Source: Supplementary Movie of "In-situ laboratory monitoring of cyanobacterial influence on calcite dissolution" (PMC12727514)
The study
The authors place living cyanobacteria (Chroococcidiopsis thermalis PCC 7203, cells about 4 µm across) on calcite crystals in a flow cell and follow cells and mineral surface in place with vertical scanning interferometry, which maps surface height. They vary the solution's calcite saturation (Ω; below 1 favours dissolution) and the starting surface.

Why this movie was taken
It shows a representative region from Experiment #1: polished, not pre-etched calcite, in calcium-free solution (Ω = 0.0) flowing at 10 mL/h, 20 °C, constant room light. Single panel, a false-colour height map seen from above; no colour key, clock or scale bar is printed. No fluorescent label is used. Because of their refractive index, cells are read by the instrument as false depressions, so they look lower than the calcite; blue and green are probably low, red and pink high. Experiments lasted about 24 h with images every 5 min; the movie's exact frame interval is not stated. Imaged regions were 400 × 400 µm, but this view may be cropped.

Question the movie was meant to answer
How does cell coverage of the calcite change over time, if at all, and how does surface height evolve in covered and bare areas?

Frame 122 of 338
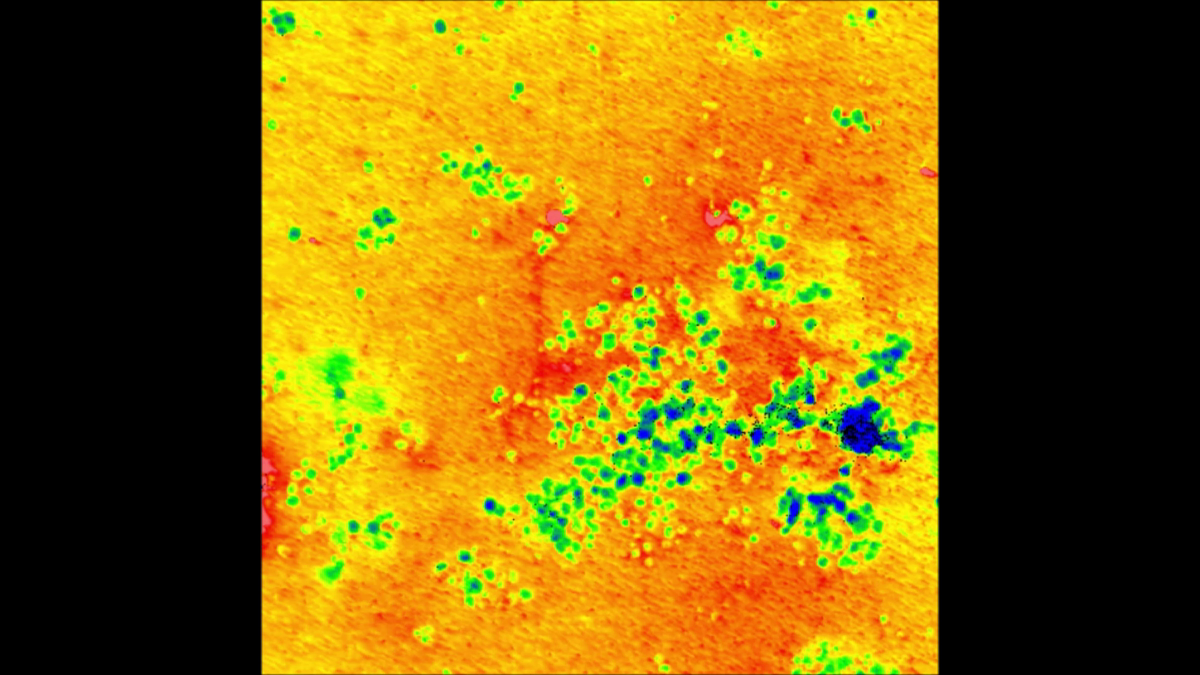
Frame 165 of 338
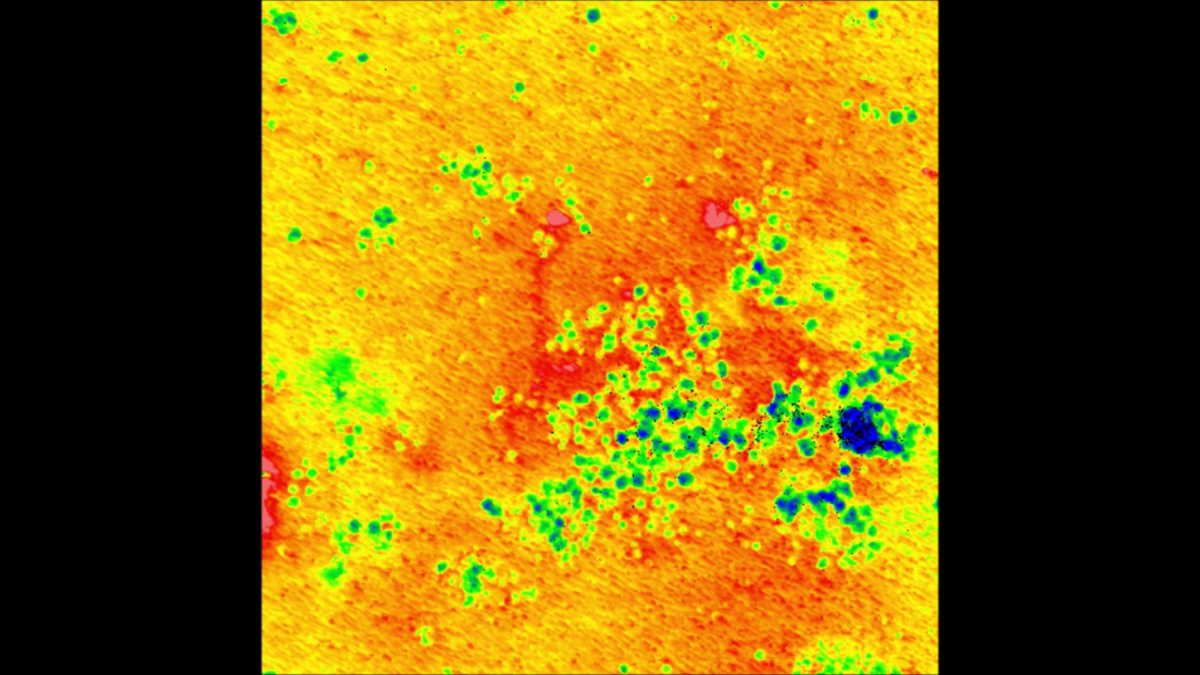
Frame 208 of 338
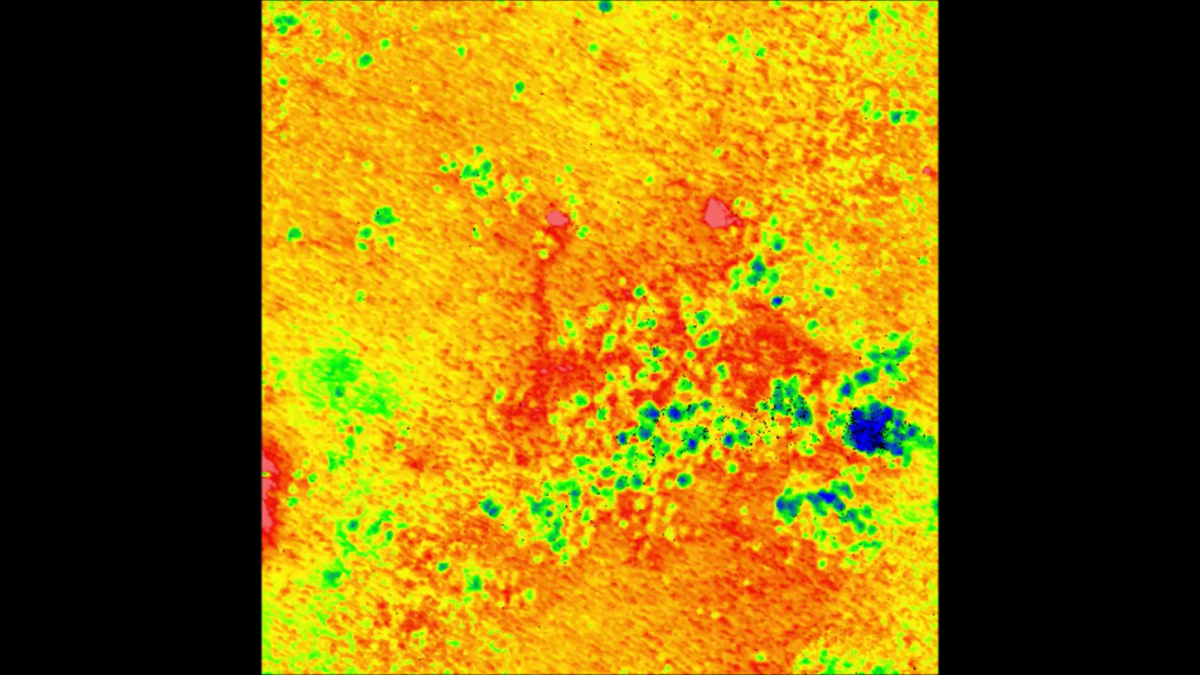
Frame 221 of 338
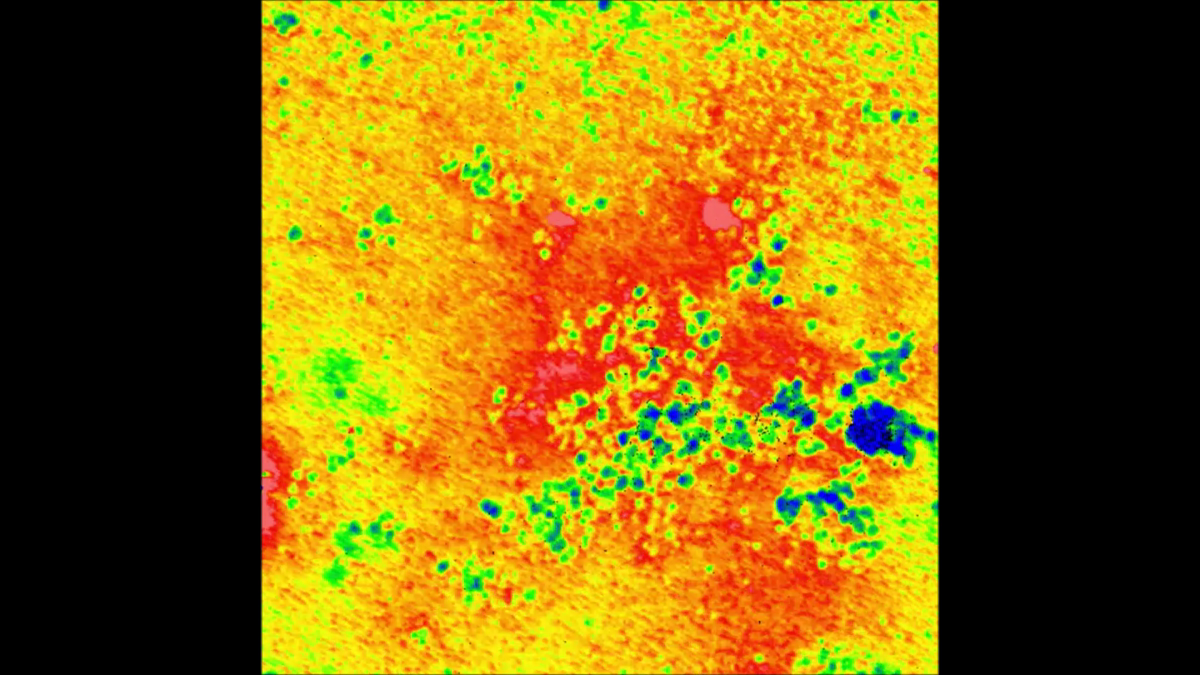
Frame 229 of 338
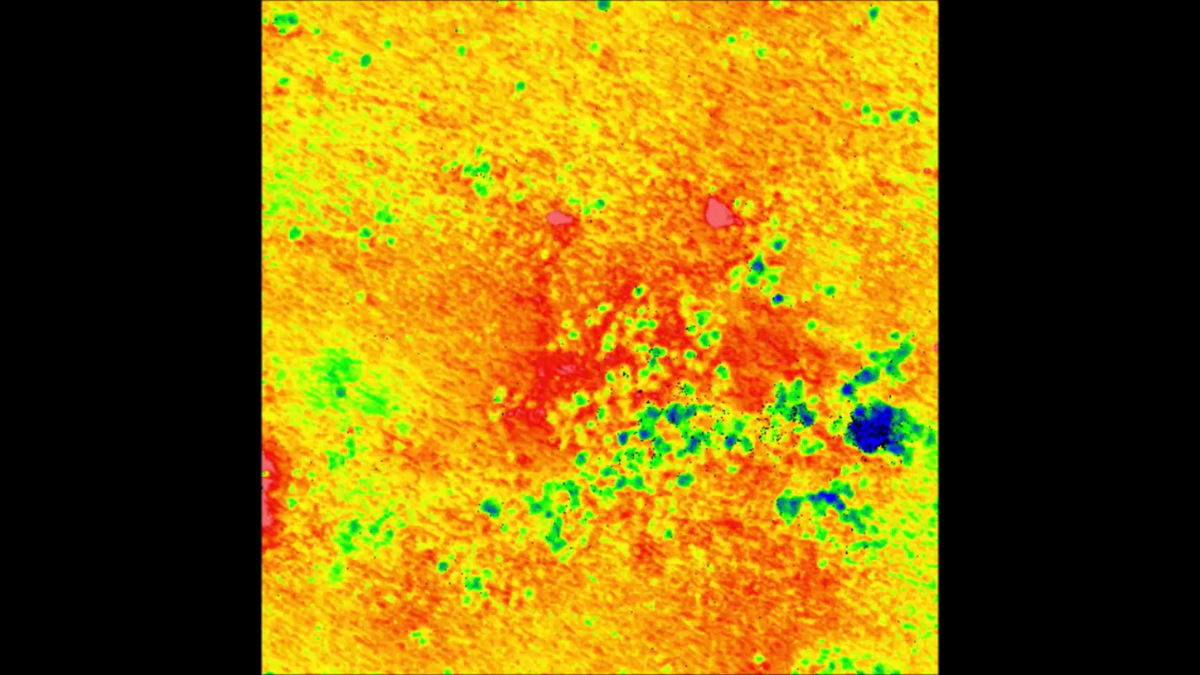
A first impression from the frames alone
The dense cluster creeps in the drift direction for hours before it suddenly breaks apart. After it forms at frame 122, the cluster's core keeps roughly its place until about frame 193. It then loosens, regroups and lies farther from the aggregate by frames 212–241, before dispersing in one step at frame 250. The notes treat the slippage and the break-up as separate events. Together they resemble slow creep followed by failure of a polymer-bound mass, which is known from loaded soft materials. If creep speeds up before rupture, detachment would be predictable and would not need a bubble. No lost reading came just before this event, unlike the first two.

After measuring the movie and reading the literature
Cell clump slipped, stalled, then was swept apart
One dense clump of cyanobacteria on calcite drifted about 1.5 µm, slipped by up to one cell width in a single frame and then stayed put for 50 frames, until an event that moved most cells in the field also scattered it, so its break-up was not the end of a speeding-up creep.

What the first reader saw is there. The link drawn between slippage and break-up is not supported. The cause of the break-up cannot be tested here: no pump or bubble record is published and no second movie exists. Everything below concerns one clump.

After the rearrangement at frame 122, a thick clump lies at the right of the aggregate. Measured against static patches, it drifted about 3 px (roughly 1.5 µm) to the right by frame 199. Its linear drift, 0.040 px per frame, exceeds that of the control patches. Between 199 and 200 it jumped a further 3 px by template, or 7-8 px at its trailing edge, at most about one cell width. All 4 of 4 sub-parts moved, as did its immediate left neighbour. The mineral stayed still in 6 of 6 patches, and cells elsewhere changed no more than usual: 24 of 131 blobs. The slip was therefore local.

The clump then stopped. In 3 of 3 windows before frame 250 there is no acceleration with either template, and a planted acceleration was recovered. Against this, the leading edge kept spreading noisily, and one template shows about 1 px of further gain.

At 250 the clump dispersed with much of the field. Outside it, 87 of 115 cell blobs lost their match within 3 px; 0 of 117 ordinary steps came close in any of three regions. Five of 6 mineral patches moved 0-2 px; the sixth could not be matched. Frames 33 and 122 look the same. A clump failing under its own creep would not rearrange cells far to its left. A flow pulse or bubble is likely but inferred, and handling is not excluded. The absence of a lost reading is weak evidence, since frames are minutes apart.

My first version kept a hint of accelerating creep before the slip at 200. It fails: it vanishes if the window ends ten frames earlier, and control patches that should be static give equally small p values. I lowered it to 10%.

The paper describes loss of single cells and no clump events. Its Fig. 2A ends near frame 160 by my inferred timing, before both events. Figs 1, 3, 4 and 6 add nothing on timing. Deformation and sloughing under flow are known from modelling (PMC9544383). What is left as new is a single drift-slip-arrest sequence, not a way to predict detachment.

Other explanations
1. Accelerating creep to rupture at 250 (the first reader). For: net drift, sudden end, leading-edge spread. Against: arrest in 3 of 3 windows, 87 of 115 outside blobs rearranged. 3%. Weakening of the clump by the earlier slip is not excluded.
2. Accelerating creep to the local slip at 200. For: positive curvature in five of six windows ending at 199 at p<0.05 with one template, three of six with the other. Against: no curvature if the window ends at 189 (p=0.57 and 0.61), p=0.23 and 0.49 from 160, and supposedly static controls give equally small p. One event; upstream side losing readings. 10%.
3. Stage drift. Against: 0 px in 6 of 6 patches at 200; the same method finds the real (8-10, 4-5) px view shift at 305-309. Under 3% for the slip.
4. Height-threshold fluctuation. Explains area jitter (about 1,400-2,400 px), not the shared shift of 4 of 4 sub-parts. 5%.
5. Handling or vibration as the cause at 250. Not testable here; about 20%.

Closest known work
Nearest opened: PMC9544383 (opened in part), a simulation of biofilm deformation, erosion and sloughing under imposed flow. Same: deformation and detachment under flow. Different: no real cells, no multi-hour drift, slip and arrest, no dissolving mineral. Left as new: only the single observed drift-slip-arrest of a cyanobacterial clump on calcite.
PMC12727514 (opened; source): same movie, coverage loss only.
PMC10313507 (opened in part): creep responses of P. aeruginosa biofilms used to estimate viscoelastic parameters; nothing on break-up in the passages returned.
PMC8352988 (abstract only): simulated migration of viscoelastic biofilm in shear flow; growth-driven.
PMC10670461 and PMC7712398 (abstracts only): fluid and bubble flow detaching adherent cells; air-liquid interface over cell layers. Relevant to the suspected cause; animal cells.
No direct match found in open papers.

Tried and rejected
- Acceleration before frame 200, which my first report gave as p=0.0135 from one window, does not survive changed windows or control patches.
- First field-wide count at 250 (66/89/73%) used an absolute colour threshold and one ordinary step; replaced by local contrast and 117 ordinary steps.
- Frame 200 looked raised on the right (0.43); with the clump box excluded, 7 of 32, within the ordinary range. The neighbour on the clump's left also moved about 3 px at 200, so the slip involved slightly more than the clump.
- Raw blue-area centroid: jitters as pixels drop out.
- Right-lobe depth and lost-pixel fraction as warnings of 250: flat.
- Registration a check failed on a library argument; replaced in a check.
- Searches 23-26, 28-30, 33 and 34: no direct match.

